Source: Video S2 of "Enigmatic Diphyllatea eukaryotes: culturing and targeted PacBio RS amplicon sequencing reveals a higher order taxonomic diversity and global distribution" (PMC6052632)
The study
The authors culture freshwater strains of Diphyllatea, describe them by light and electron microscopy, and sequence ribosomal RNA genes from the cultures and from environmental DNA to study the diversity and distribution of the group.

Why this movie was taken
It is part of the morphological description of the cultured strains. It shows a live Collodictyon triciliatum cell of strain Å85, a clonal isolate from Lake Årungen, Norway, kept at 17 °C with the cyanobacterium Microcystis as food. Earlier work describes Collodictyon as egg- or heart-shaped, 15–60 µm long, with four flagella and a ventral groove (sulcus). Filmed with a Nikon D300S camera on a Nikon Diaphot inverted microscope; the methods give differential interference contrast (DIC) for the videos. There is one panel, with no stain or fluorescent marker and no stated treatment, so colours report nothing specific. No clock or scale bar is seen in the frames supplied; frame interval, playback speed and scale are not stated. About half of the 859 frames are repeats.

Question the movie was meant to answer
What do the shape and surface of the live cell look like in the culture dish, and how do they behave over time?

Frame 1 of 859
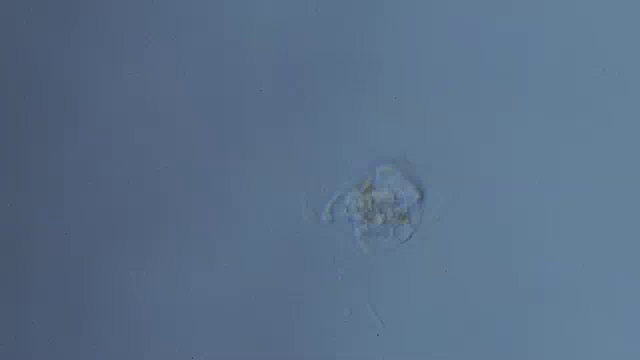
Collodictyon is a free-living predator that does every job within one cell. In earlier work, four flagella at the front of the cell drive swimming, while a ventral groove, stiffened at its edges by cytoskeleton, takes in prey. Pseudopodia form along that groove and help engulf food, which is then digested in vacuoles. The cell has no wall, so its outline depends on the cytoskeleton and on how the cortex pulls or yields. The movie asks what shape and surface this soft cell takes in the dish, and how both change with time.

Here a single cell departs from the textbook egg or heart. Its margin bulges into broad, clear lobes, and a slender, curved arm reaches out from one side, so the cortex is probably extending pseudopodia; a cell deforming under stress could look similar in one frame. Dense, granular material fills the middle and leaves the lobes clear. It is probably food vacuoles holding partly digested Microcystis, and the rounded clear body near the edge could be a vacuole or a surface bulge. Faint threads lying off the cell may be flagella, but I cannot count four or identify the groove. Whether the cell is crawling, feeding or swimming needs later frames.

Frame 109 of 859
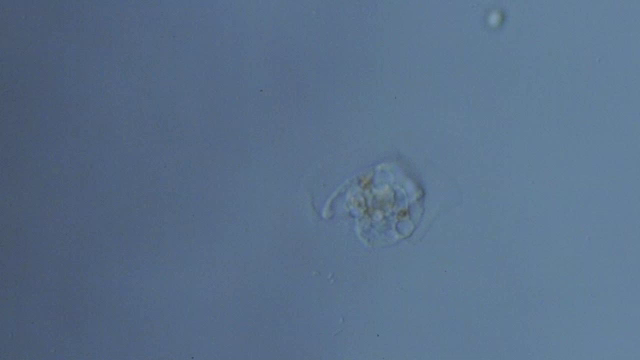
The cell holds its ground and its shape: it neither swims nor visibly crawls, and any net shift is only a few per cent of its length. The curved arm stays extended with a slightly swollen tip, and the lobes keep their outline, so the cortex is supporting a stable form rather than cycling through quick protrusion and retraction. The cell is probably resting on or attached to the dish, although slow spreading could escape so short a stretch.

The clear round body now has a complete, smooth boundary inside the lower lobe, beside a dense clump, which favours a vacuole over a surface bulge. Its diameter, about a fifth of the full width of the cell, stays the same, so nothing yet marks it as contractile. The clumps in the centre also hold their places, so cytoplasmic streaming is weak at best.

The specks and threads farther off drift independently and are probably loose bacteria or debris. The faint curved threads lying close along both flanks stay with the cell instead, and a very faint straight one points away from near the apex. These are probably still flagella. No prey is captured.

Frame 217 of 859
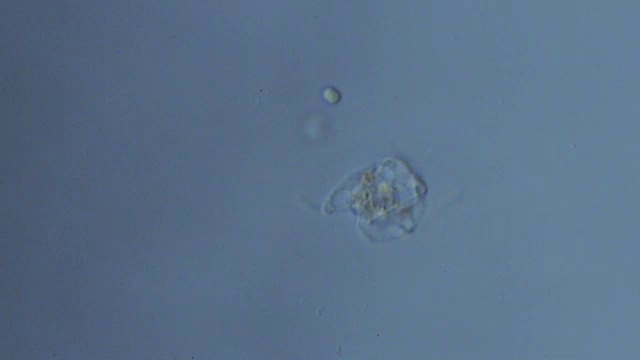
The round vacuole in the lower lobe shrinks, while the cell as a whole stays in place with much the same outline. It keeps a clear boundary but loses about a quarter to a third of its diameter, and what remains sits against the lobe's margin. A change of focus could contribute, because a sphere looks smaller in a slice off its middle, so emptying toward the surface is probable but not proved. If real, it would suit a contractile vacuole expelling water, or a spent food vacuole.

Focus has meanwhile moved to another level of the cell, where a straight ridge crosses the body obliquely and the nearby dense clump blurs. The ridge could be a surface fold or one lip of the ventral groove, whose edges are cytoskeleton-supported in earlier work; a single line cannot settle which.

Correcting my earlier reading, the "arm" may be the thickened rim of a thin clear lobe, because a faint curved boundary now spans the gap between it and the body. The cell would then be more sheet-like on that side than a slender pseudopodium implies.

The fine threads beyond both flanks change position slightly, so they are probably slowly bending flagella, though they do not propel the cell. Small rounded bodies, possibly Microcystis cells, drift past without being captured.

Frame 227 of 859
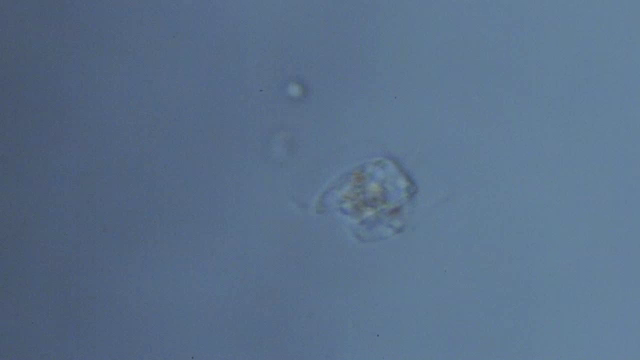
The cell shifts slightly as one piece without remodelling its surface. Its lobes, curved rim, brown clumps and the fine threads on both sides move together, holding much the same arrangement. No new protrusion forms on the leading side and no edge retracts behind, so amoeboid crawling is unlikely. The threads, probably flagella, show no clear beat that would mark this as swimming.

The two free bodies nearby drift the same way but several times farther. A weak current is probably carrying them, while the larger cell lags because it is heavier or lightly held by the dish. The cell begins to move only late in the interval, as focus changes, so a nudge of the dish could account for its share. Either way, this weakens my suggestion of firm attachment without ruling it out.

The ridge and vacuoles soften because focus has left their level; they have not dissolved. The bodies move away uncaptured, and no feeding response is visible.

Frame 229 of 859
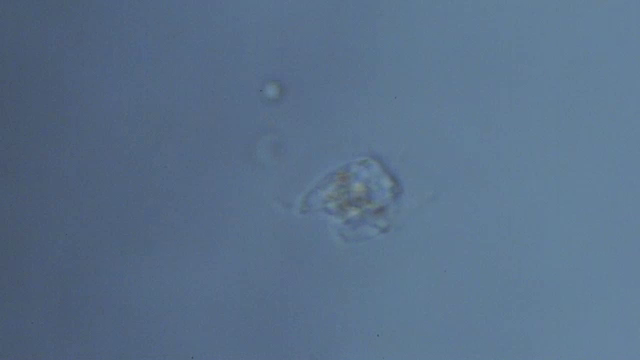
The cell is displaced almost as a rigid body, and this is probably passive transport, not locomotion. Its lobes, dense inclusions, oblique ridge and the threads on both sides all shift together in one large step, the fastest so far in a movement that has been building up. No edge advances ahead of the rest, as crawling would require, and the threads, probably flagella, keep their places relative to the body with no visible power stroke.

Both free bodies jump the same way at the same moment. One goes about half as far again as the cell and the other slightly less, so the cell is no longer clearly lagging as it was in the last note. A shift of the dish with some sloshing of the medium fits best; a brief current sweeping a loosely resting cell could look similar. The movement therefore says little about how well the cell adheres. Its cortex holds its lobed form through the jolt, with no visible contraction or rounding up.

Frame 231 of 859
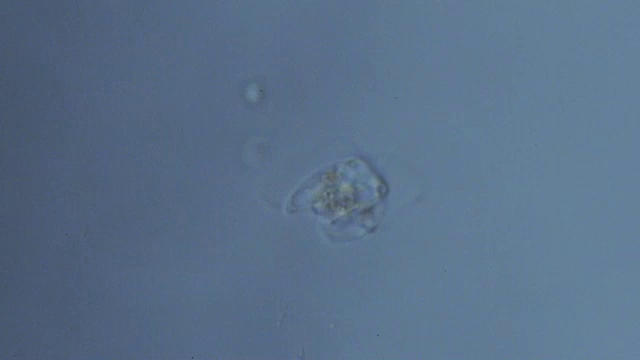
The cell is carried a little farther as one unit, again probably by a shift of the dish or moving medium. Its curved rim, thin clear lobe, ridge and dense contents keep their spacing, and the body does not noticeably turn. The two free bodies move the same way, one about half as far again as the cell and the other about equally far. A dish shift alone would move everything together, so the medium is probably flowing as well, faster at some depths than others.

Better focus brings back the oblique ridge and the granular centre. A small rounded body shows in the marginal corner of the angular body, where the ridge begins. It is not the larger round vacuole of the lower lobe, which is still there but has become a small remnant against the lobe's edge. The jolt itself did not burst it, since it was already shrinking. The ridge ends in a sharp step above the clear lobe, consistent with a fold or groove lip, but still not decisive.

Faint threads remain on both sides. The one opposite the curved rim looks more bent, which could be flagellar bending or a different focal level. I see no propulsive beat.

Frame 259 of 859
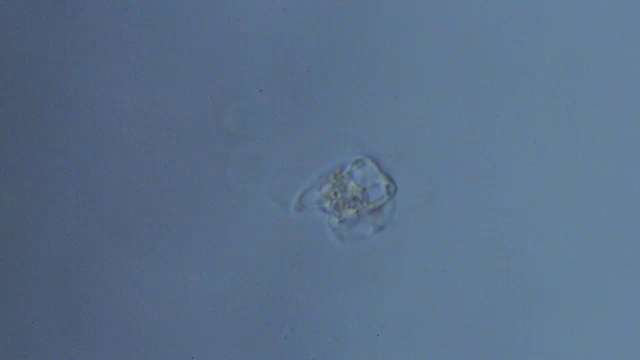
The cell keeps its angular shape and rests in place for the first half of this interval. It then moves away from its curved rim, slowly at first and faster by the end. The nearer-focused free body moves the same way by a similar amount, and so smooth a run-up looks like the dish being moved, not swimming or crawling. Before that, this body drifted the opposite way while the cell stayed put, showing again that the cell is resting on or lightly held by the dish.

Focus has moved to another level. Large clear compartments, separated by thin strands, fill the side away from the rim, while granules stay packed in the middle. The cytoplasm is therefore probably strongly vacuolated, with food remains concentrated centrally. A small rounded body shows at the apex, and another persists in the marginal corner. The shrunken round vacuole of the lower lobe can no longer be made out. The lobe is blurring at the same time, so it may have emptied completely or only left focus.

The ridge now runs into the margin of this compartmented body, while the clear lobe beneath blurs. It may be the body's edge overlapping a lobe at another depth, consistent with a fold or groove lip. The threads fade with focus, with no visible beat.

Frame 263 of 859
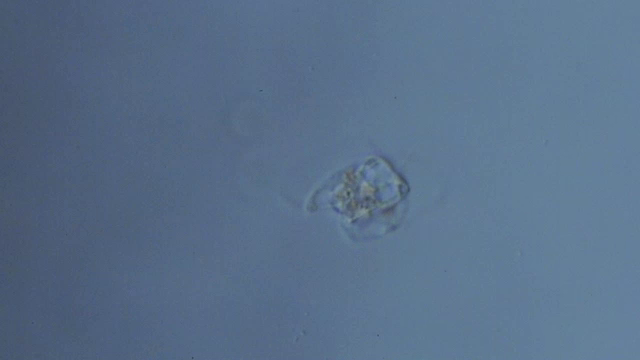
The cell again moves as one unit, away from its curved rim, and this is probably a continued shift of the dish rather than locomotion. It advances in two similar small steps, and the faint out-of-focus body and the tiny particles lying well away from it move the same way by roughly the same amount. This close match leaves less need for extra flow in the medium here than in the earlier jolts. No lobe spreads ahead and no edge retracts.

The cortex and contents ride through unchanged: the apical and marginal vacuoles, the strands between the clear compartments and the brownish granules keep their spacing. A slight focus change shows a faint boundary running from the curved rim up along the body, which supports the rim being the thick edge of a thin, clear lobe.

Faint threads show again on both sides, with a possible short one near the apex. They are probably flagella, but no beat is visible, and I still cannot count four.

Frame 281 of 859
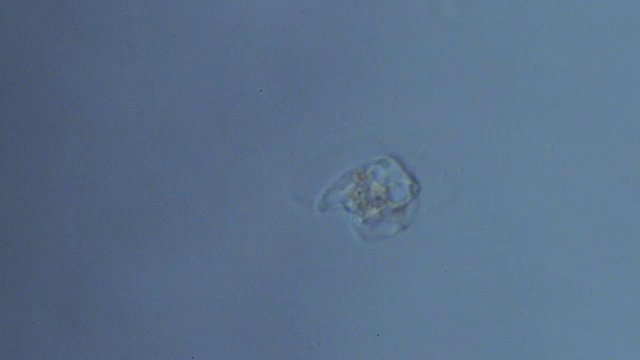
The cell rests in place for nearly the whole interval, then makes one abrupt step away from its curved rim, again as a single unit. While it rests, the faint defocused body and a tiny particle nearby drift the opposite way, so the medium is moving past a cell that sits on, or is lightly held by, the dish. The late step is probably another nudge of the dish. No lobe extends and the vacuoles and strands keep their spacing, although the centre blurs slightly with focus.

The threads offer the main change. A faint one now arches outside the margin between the curved rim and the apex, and another short one lies just beyond the apex, besides those on either side. These are probably flagella, and up to four may be present, but I cannot trace their bases. Slow bending or drag from the moving medium could explain their new positions, as could refocusing; no regular, propulsive beat is visible. A second blurred body enters far from the cell and draws no feeding response.

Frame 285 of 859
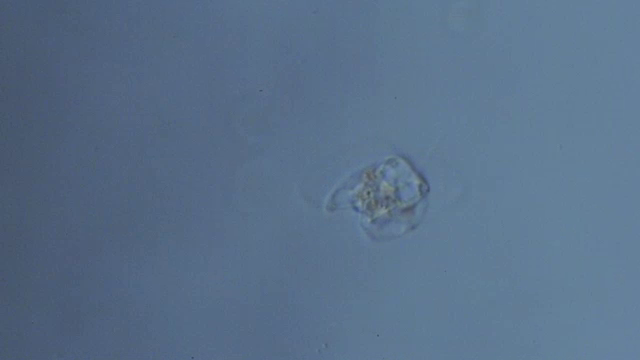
The dish carries the cell one more short step away from its curved rim, after which the cell almost stops; it is not swimming or crawling. A tiny particle well away from it moves the same way by nearly the same distance in the same step, and other faint, defocused material shifts in that direction too. With this step the cell is back, almost exactly, along this direction, where it was before the large displacement began. A dish pushed one way and then returned by the operator explains that better than anything the cell could do. The cortex neither protrudes nor retracts, and the apical and marginal vacuoles keep their places.

The threads, probably flagella, lie curved and well outside the body. The one beyond the marginal vacuole now appears as a broad, faint loop, and another extends obliquely from near the apex. Slow bending could produce this, but a slight refocusing also sharpens the granules and could simply reveal more of each thread. Such long, loosely curved threads without a visible beat suggest a resting cell, though a beat faster than the frame rate could be missed. Their bases remain untraceable.

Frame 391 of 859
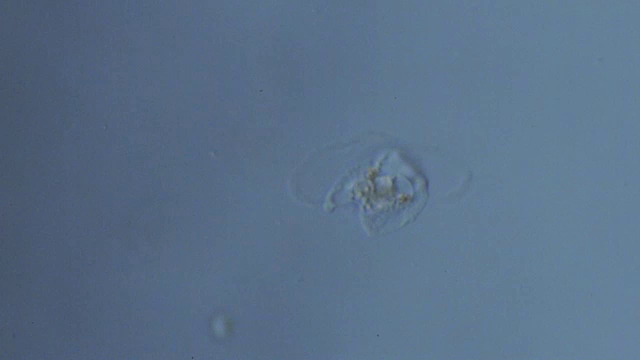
The cell has lost the round vacuole from its lower lobe and has reshaped that lobe, while its flagella stay spread and almost motionless. The lobe comes back into focus at least as sharply as when the vacuole was plain, yet it holds only a small kink at the margin where the shrunken vacuole last lay. With the earlier shrinkage, this favours real emptying at the surface, although collapse or movement to another depth remains possible. In Dictyostelium, contractile vacuoles expel water by fusing with the plasma membrane (PMC7262877). Something similar would help a freshwater cell shed water, but one loss without refilling does not show a cycle.

Just before the end, stretches of time seem to be missing. A free body beside the rim, so far passing uncaptured, jumps a long way at once, while the cell hardly moves. Across the same gap the blunt lobe becomes pointed and the strands between the apical compartments are rearranged, although the dense clumps stay in focus. The soft cortex probably reshaped during that unrecorded time, so its speed is unknown.

A long flagellum leaves the apical region in a wide arc around the curved rim, and a hooked one lies on the opposite side. Both bow wider after the gap, but neither beats visibly. A second line near the apex may be another flagellum; I cannot count four. The lobe and rim look finely granular, as thin extensions of the cell's own surface.

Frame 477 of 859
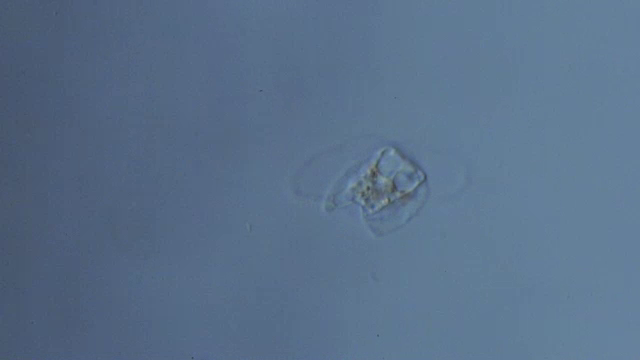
The cell stays at rest, and its body proves to be layered: a vacuolated, angular part lies at one depth and the thin lobes at another. As focus moves gradually between them, the apical and marginal vacuoles return with clear boundaries, so their earlier fading was not emptying. The oblique ridge sharpens along the body's edge, while the brown clump near the marginal vacuole blurs beneath its line. That clump, probably food remains, therefore lies at a different depth from the ridge. The clear lobe continues past the ridge with nearly the same outline, which strengthens the case for an overlapping fold or groove lip, without proving which.

The long flagellum keeps its wide arc around the curved rim and the one opposite stays in place, both fading with focus and showing no visible beat. The large free body drifts out of view while the cell holds position, so the medium is still moving past it. I see no crawling, feeding or clear cortical remodelling.

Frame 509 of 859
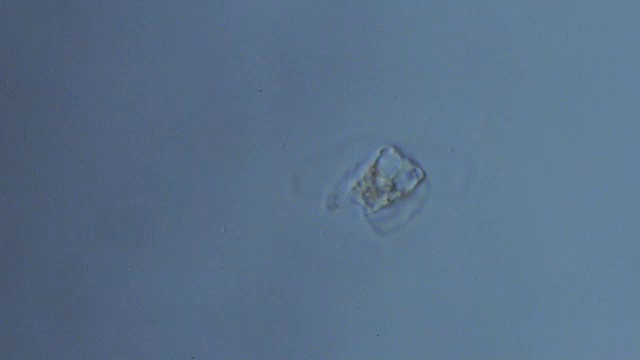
The cell stays at rest, and its interior shows a foam-like organisation: large clear vacuoles fill the apical and marginal side, while thin cytoplasmic strands link them to the granular centre. Focus drifts gradually to the level of this vacuolated body, sharpening its margin and blurring the lobe and curved rim. A small rounded body reappears at the apex, much as when this level was last in view, and a small oblong one shows in the marginal corner. These compartments neither fill nor empty here, unlike the round vacuole that the lower lobe lost earlier. They are therefore more likely to be storage or digestive spaces than contractile ones, though that is a guess.

The body keeps nearly straight sides and sharp corners, although a soft, wall-less cell full of vacuoles would tend to round up. A pellicle beneath the membrane, reported in Collodictyon from the groove rim toward the dorsal side (PMC12133344), probably braces these edges, perhaps including the groove lips; adhesion to the dish could also hold them.

The flagella keep their faint arcs without a visible beat. A tiny particle drifts slowly past while the cell holds position, so the medium still moves around it. I see no feeding or reshaping.

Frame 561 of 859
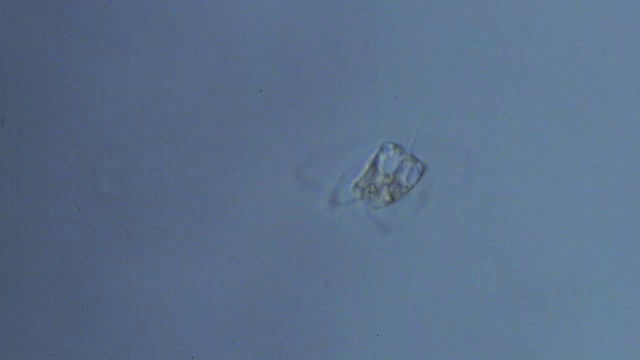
The cell stays at rest, and a fine, nearly straight thread now projects clearly from the margin between the apical and marginal vacuoles, almost certainly a flagellum. It sharpens gradually as focus reaches another level of the body, and a faint trace has pointed the same way since early on, so it was there all along, leading out of the earlier focal planes. It is the first thread I can follow to the body margin. A second, shorter line seems briefly to share its base, which could be another flagellum or an optical edge. Since Collodictyon flagella insert at the front in earlier work, this side is probably anterior, and the thin lobe and curved rim probably lie toward the rear. The other arcs stay faint, with no visible beat.

The edge by the ridge swells into a smooth curve as the lobe blurs. It does so gradually with focus, so another optical slice is likelier than reshaping, and the sharp corners I attributed to bracing evidently belong to only part of the cell's depth.

Partway through, a short stretch of time again seems to be missing. Across it, the marginal compartments change from an irregular space to two elongated ones in a single step, so some rearrangement of vacuoles or a focus jump went unrecorded. The straight flagellum keeps nearly the same angle across the gap. No feeding is visible.

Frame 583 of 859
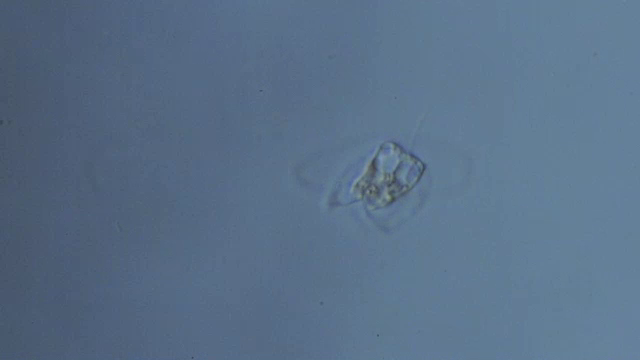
The cell remains at rest, and its thin clear part now looks more like a skirt around the angular, vacuolated body than a single lobe. As focus drifts gradually back toward that level, a faint, curved boundary shows from the lower lobe up past the ridge side toward the marginal vacuole, and another runs from the curved rim up toward the apex. The cell has probably spread a thin margin at a different depth from its thicker body, perhaps against the dish; blur from out-of-focus cell edges could exaggerate its extent.

The edge by the ridge stays gently convex at this level, with its corner by the marginal vacuole slightly sharper than before. This small change follows the focus and gives no sign of cortical reshaping. The vacuoles and their strands persist.

The straight anterior flagellum holds its angle while fading, and the wide arcs beyond both flanks become clearer together. That makes at least three probable flagella in view at once, none visibly beating. No prey is captured.

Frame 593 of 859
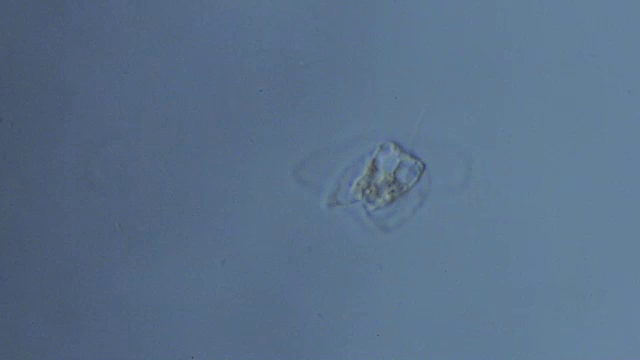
The cell stays at rest, with no crawling, feeding or visible reshaping in this short interval. Its angular body, the lower lobe and the curved rim keep their positions and outlines. The strands around the apical and marginal vacuoles remain, so the vacuoles neither empty nor fuse.

The faint boundary around the lower lobe and ridge side becomes slightly clearer without moving outward. This fits a small focus change better than active spreading, and it modestly supports the thin skirt being a real part of the cell at another depth rather than only blur from the body's edge.

The straight anterior flagellum and the wide arcs beyond both flanks hold their courses, again with no visible beat. A tiny rod far from the cell, possibly a bacterium, also stays put; it may be stuck to the dish, so it cannot tell us whether the medium has stopped flowing.

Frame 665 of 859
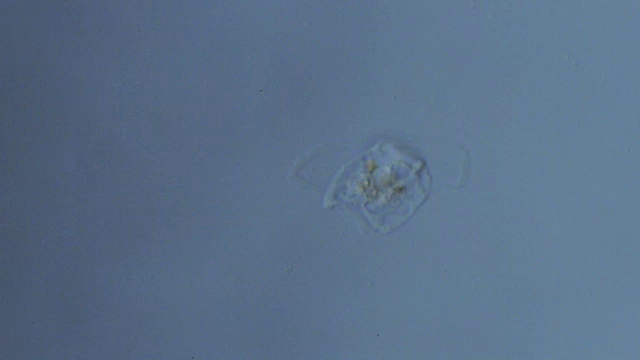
The cell stays at rest, and the thin skirt proves to be a real part of it: a broad, clear layer that extends past the angular vacuolated body on both flanks. As focus moves gradually to this level, the skirt's edge sharpens in place into a crisp outline, from the curved rim toward the apex and from the lower lobe up to the marginal vacuole. That edge does not advance, and blur from the thicker body can no longer explain it.

A still thinner veil fills the notch between the lower lobe and the rim's tip, where the notch looked open when the lobe was last in sharp focus. Its straight edge first runs from rim tip to lobe tip, then pulls in toward the notch and becomes uneven, most clearly near the lobe tip. The inner edge of the lobe beside it stays fixed, so this is probably an active sheet of membrane, like a small pseudopodium, withdrawing slowly; some of the fading could still be focus. In earlier work the groove can split the rear of Collodictyon into lobes, so this may be its posterior end, but that is a guess.

The lower lobe shows thin curved lines inside it, probably folds or clear compartments. The central granules, probably food remains, keep their places. The straight anterior flagellum fades with focus, while both flanking flagella sharpen into fine, bent threads with no visible beat; the bend beside the rim is now a sharp corner instead of a round arc.

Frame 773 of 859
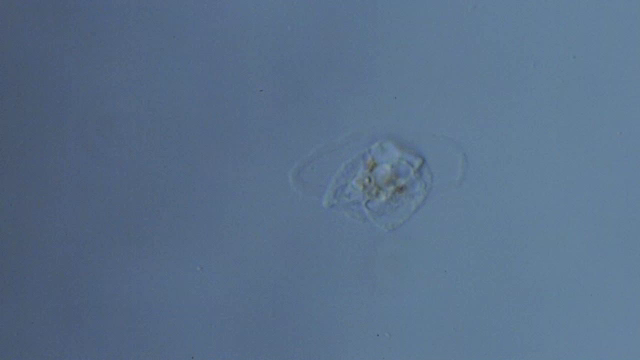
The cell draws in the thin veil between its lower lobe and the rim's tip, the clearest active change of shape recorded so far. The veil's edge turns scalloped and retreats steadily toward the notch, until only a small uneven patch remains close to the body. The lobe margin and dense granules beside it stay sharp and in place, so focus cannot account for the retreat. Slow withdrawal of a pseudopodium-like sheet fits best, since diphylleids are known to form pseudopodia (PMC12133344); passive folding of a slack membrane could look similar. It catches nothing.

The two long flagella show more of their layout. They bow out from near the apex, one over each flank, and curve back beside the body. Their convergence strengthens the case for an anterior apex, as does the straight flagellum seen earlier, although I cannot trace these two to their bases or count four. The sharp corner in the one beside the rim becomes blunter, so the flagella probably bend very slowly, but nothing resembles a beat.

The apical vacuole and a rounded clear compartment among the granules regain sharp boundaries, so both have persisted. The rest of the skirt holds its outline, and its lower lobe looks finely granular. I see no feeding or crawling.

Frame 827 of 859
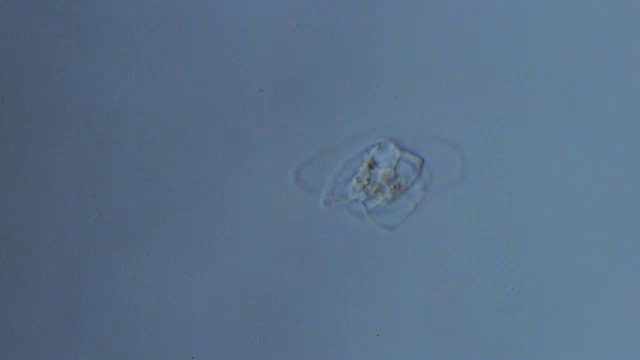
The cell finishes withdrawing most of its thin veil and then rests, with its two layers visible together: an angular, vacuolated body overlaps a wider clear skirt. The last patch of veil in the notch shrinks to a small flap before focus moves. The lower lobe beside it keeps its pointed outline, so only this part of the margin is being remodelled. Focus then moves into the body, so the strands around the apical and marginal vacuoles and the oblique ridge sharpen in place while the skirt's granular texture fades. The ridge closes off the body's edge well inside the lower lobe's outline, which strengthens the reading of an overlapping fold or groove lip but still does not identify the groove.

A thin line joins the curved rim's tip to the central body, as it did when this level was last in view, so the rim probably borders a clear lobe of its own, closed on its inner side. The rounded compartment among the granules looks more evenly filled at this level; it could be a food vacuole or the nucleus, which unstained optics cannot settle.

Both flanking flagella keep their wide arcs with no visible beat. The cell does not crawl or feed.

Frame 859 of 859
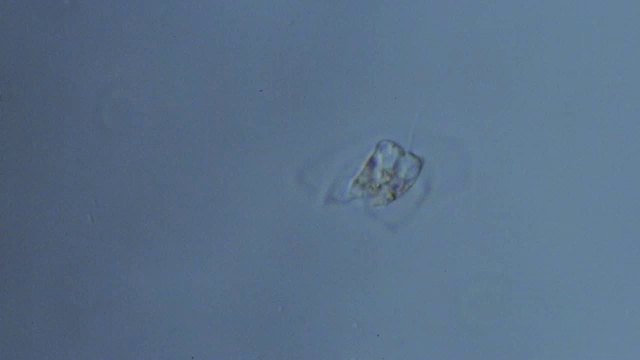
The cell ends the movie still at rest, and its straight flagellum returns with nearly the same position and angle as before, rising from a small dip in the margin between the apical and marginal vacuoles. It emerges gradually as focus leaves the skirt and both flanking flagella, so it lies at a different depth, on the thicker body's side. Its return favours a flagellum held still, although a beat between views cannot be excluded. At least three probable flagella are now established; a fourth remains unconfirmed.

The body looks more compact here, with a smooth, curved edge where the ridge was, and its granular rear stands out while the skirt blurs without shifting its outline. This repeats the earlier optical slice, so the cell has probably not contracted. The rounded compartment among the granules loses its boundary with focus and stays unidentified.

Over the movie, the cell keeps its basic plan, a vacuolated body with central food remains overlapping broad clear lobes, but its margin is not static. A round vacuole in the lower lobe shrank and was lost, the lobe became pointed, and a thin veil beside it was withdrawn. The cell has also crept, apex first, by about a quarter to a third of its length. Slow locomotion or drift of the dish could explain that, as no fixed landmark moves or stays with it. I saw no feeding or swimming.

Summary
Collodictyon is a wall-less predator whose shape depends on its cortex and cytoskeleton. In earlier work, four flagella drive its swimming and a ventral groove takes in prey. Here one cell rests, or is lightly held, on the dish. Its angular body is strongly vacuolated, with granules, probably food remains, packed centrally and toward the presumed rear. A thin, clear skirt of lobes lies at another depth. The abrupt whole-body shifts (about frames 225–231 and 251–285) are best explained by the dish being moved and returned, because the cell ends where it began along that line. Apart from these, the cell creeps apex first by about a quarter to a third of its length over the movie, by slow locomotion or drift of the dish.

Its margin also changes slowly. A round vacuole in the lower lobe shrinks (about frames 110–240) and is gone when the lobe is sharp again (331–387). A thin veil between the lower lobe and the rim's tip is withdrawn (about 640–815). Two breaks in the recording (387–389 and 543–545) hide unknown lengths of time; across the first, the lobe changes from blunt to pointed. Many other changes follow focus. Two long, arched flagella flank the cell and a straight one rises from the anterior margin (561, 859). They bend slightly, but none visibly beats. I saw no feeding or swimming.

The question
The movie answers the question largely for shape and partly for behaviour. The cell is not a simple egg or heart, but an angular, vacuolated body (frames 509, 583, 859) overlapping a broad, clear skirt with a lower lobe and curved rim (391, 665). An oblique ridge (231, 477, 827) may be a surface fold or a groove lip, but the groove itself is not identified. Its behaviour is rest with slow remodelling of the margin: the lobe vacuole is lost, the lobe reshapes, and a veil is drawn in. In the companion movie of the same strain, cells swim as compact, egg-like or tailed forms with straight flagella at the broad end. That supports reading the broad end with the straight flagellum as anterior, and suggests that this spread form belongs to resting cells. Four flagella, cell size and real speeds cannot be established.

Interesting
1. The lobe vacuole shrinks and does not return. It could be a contractile vacuole expelling water, as in Dictyostelium (PMC7262877), a spent food vacuole, or a vacuole that collapsed under stress. I am fairly confident that it was lost, because the lobe was later as sharp as before, but not of its identity. Longer films at fixed focus, with varied osmolarity and a fluid-phase dye, would show whether it refills in a cycle.

2. A thin veil fills the notch of the skirt and is then withdrawn. It could be a pseudopodium that found no prey, a slack fold, or adhesion giving way. I am confident of the withdrawal, which happens while its neighbours stay in focus, but unsure of its cause. Actin labelling, interference reflection imaging and prey added beside the notch could separate these.

3. The cell rests with its flagella spread wide and nearly still. This could be a sit-and-wait posture or a response to stress or confinement, and the apex-first creep could be slow gliding or mere drift. I am fairly confident that the flagella do not beat strongly, but not why. High-speed imaging of undisturbed cells with and without Microcystis, next to particles fixed to the dish, would test both.

